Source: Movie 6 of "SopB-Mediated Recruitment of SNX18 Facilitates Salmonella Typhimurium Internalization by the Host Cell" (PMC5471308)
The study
The authors infect cultured cells with Salmonella Typhimurium and film the first minutes of bacterial entry, to test what the host protein SNX18, a sorting nexin with a phosphoinositide-binding PX domain, does there.

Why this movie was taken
To compare SNX18 with probes for particular membrane phosphoinositides in the same live cell. HEK293 cells, 8 h after co-transfection with mCherry-SNX18 and one EGFP-tagged probe, are infected with non-fluorescent bacteria, seen only in DIC. Three columns show three separate recordings, one per probe: Akt-PH (left; binds PtdIns(3,4)P2 and/or PtdIns(3,4,5)P3), TAPP1-PH (middle; PtdIns(3,4)P2) and Btk-PH (right; PtdIns(3,4,5)P3). Rows from top: DIC, SNX18 (grey), probe (grey), merge (SNX18 red, probe green). Confocal time-lapse, 0.2 min between frames; printed clock 0.0 to 1.2 min; caption gives 1–5 min post infection. No scale bar is visible in the frames supplied.

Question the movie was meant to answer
How do the SNX18 signal and each probe signal behave over time near the bacterium, and how do they compare in place and timing?

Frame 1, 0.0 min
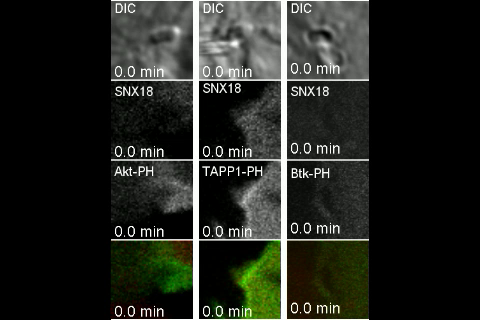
Salmonella is engaging HEK293 cells, and the question is which membrane lipids accompany SNX18 to the entry site. From other work, the bacterium injects type III effectors: SopE and SopE2 activate Rho GTPases that drive actin ruffling, while SopB, a phosphoinositide phosphatase, remodels membrane lipids. In HeLa ruffles SopB raised Akt-PH and TAPP1-PH but not Btk-PH significantly, pointing to PtdIns(3,4)P2 more than PtdIns(3,4,5)P3 [PMC3136525], although earlier work reported both. SNX18 has a membrane-binding PX-BAR module, and its SH3 domain can recruit dynamin-2 [PMC5891424]. The PH probes report where their lipids become exposed on the cytosolic face.

At clock zero, DIC shows bacteria at or over the host cells, but SNX18 is still mostly diffuse, with no distinct focus beside them. Akt-PH is already stronger in a protruding cell margin near the bacterium, where SNX18 is weak, and TAPP1-PH lines the margin of a pointed protrusion whose SNX18 is at cytosolic level. Lipid signalling has therefore probably begun before clear SNX18 recruitment in these two cells, although folded or thicker membrane could also brighten a probe. In the third cell, a curved Btk-PH band is no brighter than the cytosol and stands out because of a dark gap behind it, so it is probably a thin strip of cytoplasm beside the bacterium, not a PtdIns(3,4,5)P3 signal. Clock zero is not first contact, and the three cells may be at different stages.

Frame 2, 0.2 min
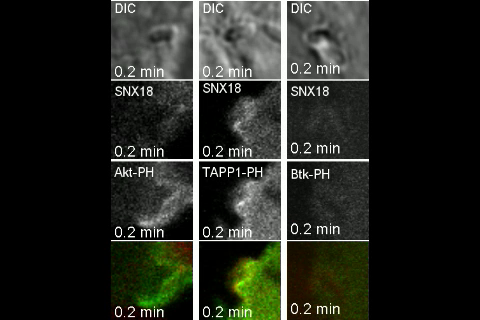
The host cells are now pushing membrane out around the bacteria, and SNX18 begins to concentrate on it. In just 12 s the Akt-PH-rich margin has extended into a curved arm sweeping past the bacterium, with the probe strongest at its advancing end. That speed fits actin-driven ruffling, although actin is not labelled. SNX18 forms only a faint band along this arm and a small spot near its base, so in this cell it still lags the lipid signal and does not match its distribution.

In the TAPP1-PH cell, the pointed protrusion has swollen into a rounded bulge. SNX18 and TAPP1-PH both sharpen into a short bright patch at its edge, largely overlapping, which suggests SNX18 is joining PtdIns(3,4)P2-containing membrane; folded membrane could contribute. SNX18 seems to reach slightly farther outward, but movement between channel exposures could cause that offset.

In the third cell, SNX18 recruitment has just started as a faint, arch-shaped haze at the bacterium, a little above the cytosol. Btk-PH there is no higher than elsewhere in the cell, so SNX18 begins to arrive without a visible PtdIns(3,4,5)P3 rise.

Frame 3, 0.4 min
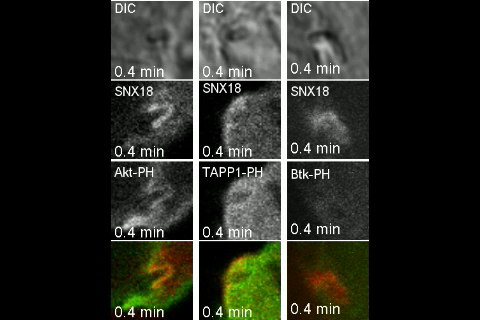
SNX18 is now loading strongly onto membrane next to the bacteria in the first and third cells. In the first, it outlines a hairpin matching the bacterium's position in DIC, probably the wall of a forming entry cup. Akt-PH traces the same hairpin weakly but stays strongest in the outer ruffle, where SNX18 is no brighter than the cytosol. The two therefore share membrane, but SNX18 does not simply follow the richest Akt-PH lipid pool; membrane curvature or protein partners may help retain it near the bacterium.

In the TAPP1-PH cell, the bulge has broadened and the shared bright patch has gone. SNX18 now favours the outer rim, at nearly twice its cytosolic level, while TAPP1-PH is more even, with a dark gap where DIC places the bacterium, suggesting host cytoplasm surrounds or abuts it.

In the third cell, SNX18 forms a broad arch lying over the bent dark outline of the bacteria, at about three times its background. Btk-PH brightens slightly under the part of the arch nearest the cell edge, roughly a tenth above the cytosol. A small PtdIns(3,4,5)P3 signal may therefore accompany SNX18's arrival, although folded or thicker cytoplasm could give the same rise.

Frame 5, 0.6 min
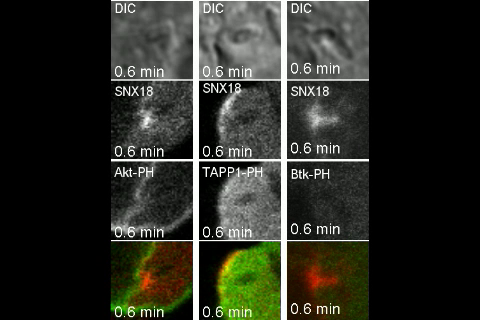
The entry membranes are remodelling quickly, and SNX18 is being concentrated into smaller areas. In the first cell, the SNX18 hairpin has collapsed within 12 s into a bright focus just inside the cell margin, near the outward end of the bacterium, while a dark gap in diffuse SNX18 beside it shows the bacterium now displacing cytosol. Akt-PH no longer traces the cup walls and instead lines the cell margin; at the focus it is no clearer than at similar depths along that margin. The cup is probably narrowing or closing, with SNX18 held at its neck, where its BAR domain and dynamin-binding SH3 domain could act; scission itself is not shown, and a focus shift could also hide the walls.

In the TAPP1-PH cell, SNX18 has gathered into a continuous crescent along the bulge's outer edge, at about twice its cytosolic level, where TAPP1-PH is only modestly raised. Neither lines the now clearer gap at the bacterium.

In the third cell, the SNX18 arch has gathered into a patch at the cell edge, with one arm reaching inward to the bacteria. The slight Btk-PH rise has gone from this region while SNX18 has strengthened, so PtdIns(3,4,5)P3 is a poor predictor of where SNX18 stays.

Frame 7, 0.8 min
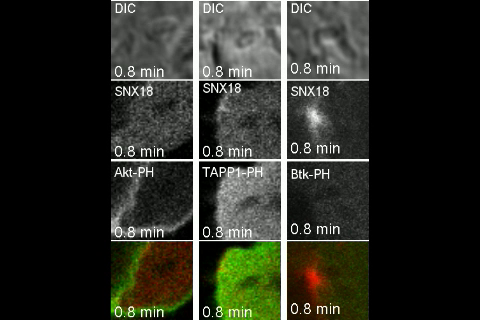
SNX18 is now leaving the membrane in two of the cells, which makes its recruitment a brief pulse. In the first cell, the focus has vanished within 12 s, leaving diffuse SNX18 with a persisting gap at the bacterium. Akt-PH still lines the margin, whose kink beside the focus has straightened, so loss of lipid along that margin does not explain the release. Akt-PH at the former focus has itself fallen to cytosolic level, however, so a local lipid change there remains possible. SNX18 may let go as the cup closes and its curved neck disappears, although the focus could have moved out of the optical plane and closure is not resolved.

In the TAPP1-PH cell, the SNX18 crescent has shrunk to a faint remnant as the bulge's edge flattens. TAPP1-PH remains broadly distributed, and the gap at the bacterium persists without a rim of either protein.

In the third cell, SNX18 persists. Its inward arm has withdrawn into a compact, brighter patch at the cell edge, while the bacteria have shifted inward from it and a dark gap in Btk-PH lies near one of them. SNX18 is thus being left at the mouth of the entry site, not carried in around the bacteria, still without Btk-PH enrichment. This site is probably at an earlier stage, or its SNX18-bearing membrane is longer-lived.

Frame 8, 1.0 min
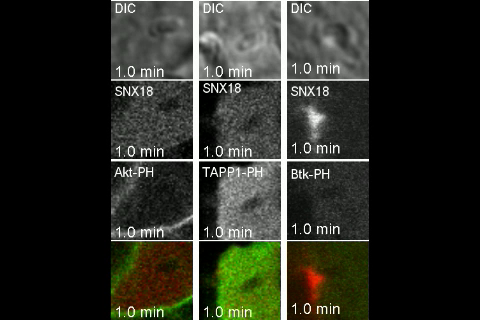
The first two sites have now finished their SNX18 pulse, and bacteria at all three appear embedded in the host cell. In the first cell, DIC shows an oval bacterium well inside the margin, matching the gap that diffuse SNX18 has kept since the focus formed. Neither SNX18 nor Akt-PH rims it. The nearby Akt-PH-rich margin has moved outward and dimmed, so the ruffle is probably subsiding as its lipid signal declines, after SNX18 left; tilting out of focus could also dim it. Akt-PH stays strong on another stretch of the cell edge, which recruits no SNX18.

In the TAPP1-PH cell, the last SNX18 remnant has gone from the flattened edge, while the unrimmed gap persists. Sealing of these vacuoles is not resolved.

In the third cell, the bacteria have turned and moved farther inward, clear of SNX18, which stays at the cell edge as a brighter, narrower wedge. A new tail now runs along the edge, in a different direction from the inward arm seen at 0.6 min, which has not returned. SNX18-bearing membrane there is still being reshaped after the bacteria have passed it, without Btk-PH enrichment.

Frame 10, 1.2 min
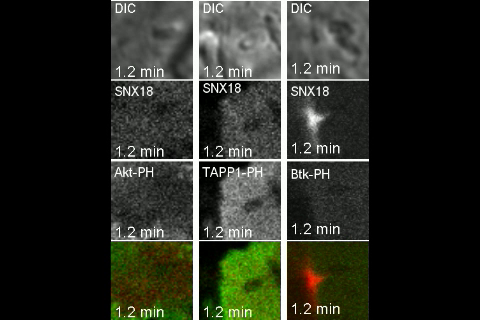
SNX18 is still engaged at only one of the three sites. In the third cell it holds a bright focus at the cell edge, now over a smaller area, with a sharper point reaching into the cell and a fainter tail along the edge. The bacteria lie inside the cell, separated from it and without an SNX18 rim. SNX18-bearing membrane has thus lasted at least 48 s there, possibly as a closing mouth, a residual fold or a tubule, and Btk-PH shows no focus matching it.

In the first cell, Akt-PH has lost both lined margins at once, including the one far from the bacterium, and the dark area outside the cell has filled with diffuse signal. A shift in optical plane or cell position is likelier than lipid turnover within 12 s. The bacterium's gap in diffuse SNX18 is still there, again with no rim.

In the TAPP1-PH cell, the bacterium's gap remains unrimmed. A second dark area deeper in the cell, beside a dark rod in DIC, is clearer again; it was already at the edge of view before SNX18 was recruited, so it is not a new entry event. It could be another bacterium or a cell structure, and it too lacks SNX18 or TAPP1-PH enrichment.

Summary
Salmonella enters by making host cells push membrane around it. In other work, SopB reshapes phosphoinositides while SopE/SopE2 drive actin. Here SNX18 begins diffuse (0.0 min), while Akt-PH and TAPP1-PH already mark protruding margins. In the Akt-PH cell, a ruffle extends by 0.2 min. SNX18 outlines a hairpin, probably an entry cup, at 0.4, condenses to a focus at 0.6 and is gone by 0.8. In the TAPP1-PH cell, SNX18 shares a short edge patch with the probe at 0.2, forms a crescent along the swollen bulge at 0.6, then fades by 1.0. In the Btk-PH cell, SNX18 starts as a faint haze at 0.2, arches over the bacteria at 0.4, then condenses and stays at the cell edge through 1.2 while the bacteria move inward past it. SNX18 thus joins selected entry membranes, briefly at two sites and for longer at the third, probably helping shape or close them. By 1.0, bacteria in all three cells appear embedded without a rim of SNX18 or probe. Vacuole sealing is not resolved.

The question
The movie answers this partly. SNX18 partly overlaps Akt-PH on the hairpin (0.4), but not on the richest ruffle, and it leaves while Akt-PH still lines the margin (0.6–0.8), although Akt-PH at the focus itself also falls to cytosolic level. SNX18 overlaps TAPP1-PH at 0.2; by 0.6 SNX18 is at about twice its cytosolic level at an edge where TAPP1-PH is only modestly raised. Btk-PH rises only slightly, about a tenth above cytosol, under part of the SNX18 arch at 0.4, and loses that rise by 0.6 as SNX18 strengthens. Abundant PtdIns(3,4,5)P3 therefore seems unnecessary for SNX18 retention, while a PtdIns(3,4)P2 contribution is plausible; in HeLa ruffles SopB raised TAPP1-PH but not Btk-PH significantly [PMC3136525]. In a companion movie SNX18 R303Q stays cytosolic as a bacterium slowly enters, so recruitment probably needs an intact PX domain if, as seems likely, R303 lies there. One cell per probe, different entry stages, dim Btk-PH, high cytosolic TAPP1-PH and focus shifts prevent a firm lipid assignment.

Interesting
First, SNX18 shifts from cup-like outlines to a focus in the first cell (0.4–0.6) and from an arch to an edge patch in the third. It may move toward a closing neck. Confidence is moderate for condensation and low for closure. SNX18 lacking its SH3 domain still gathers around a bacterium in a companion movie, so that domain is not needed for arrival; rapid volume imaging with a dye reporting access from outside, plus BAR mutants and dynamin inhibition, would test what closes the neck.

Second, the slight Btk-PH rise at 0.4 coincides with SNX18's arch and is gone 12 s later. A brief PtdIns(3,4,5)P3 signal might help load SNX18 and then be converted to another lipid. Confidence is low because the rise is small, seen once, and could be thicker or folded cytoplasm; brighter probes with a membrane marker, PI3K inhibition and SopB mutants would test it.

Third, SNX18 lasts at least 48 s at the cell edge in the third cell, first with an inward arm that withdraws, then with a point and a tail along the edge, after the bacteria have moved inside. It may mark a slow-closing mouth or a residual fold; in a companion movie SNX18 also stays along the cell edge after leaving the bacterium. Confidence is moderate for persistence, low for cause. Longer recordings and correlative electron microscopy would distinguish these.

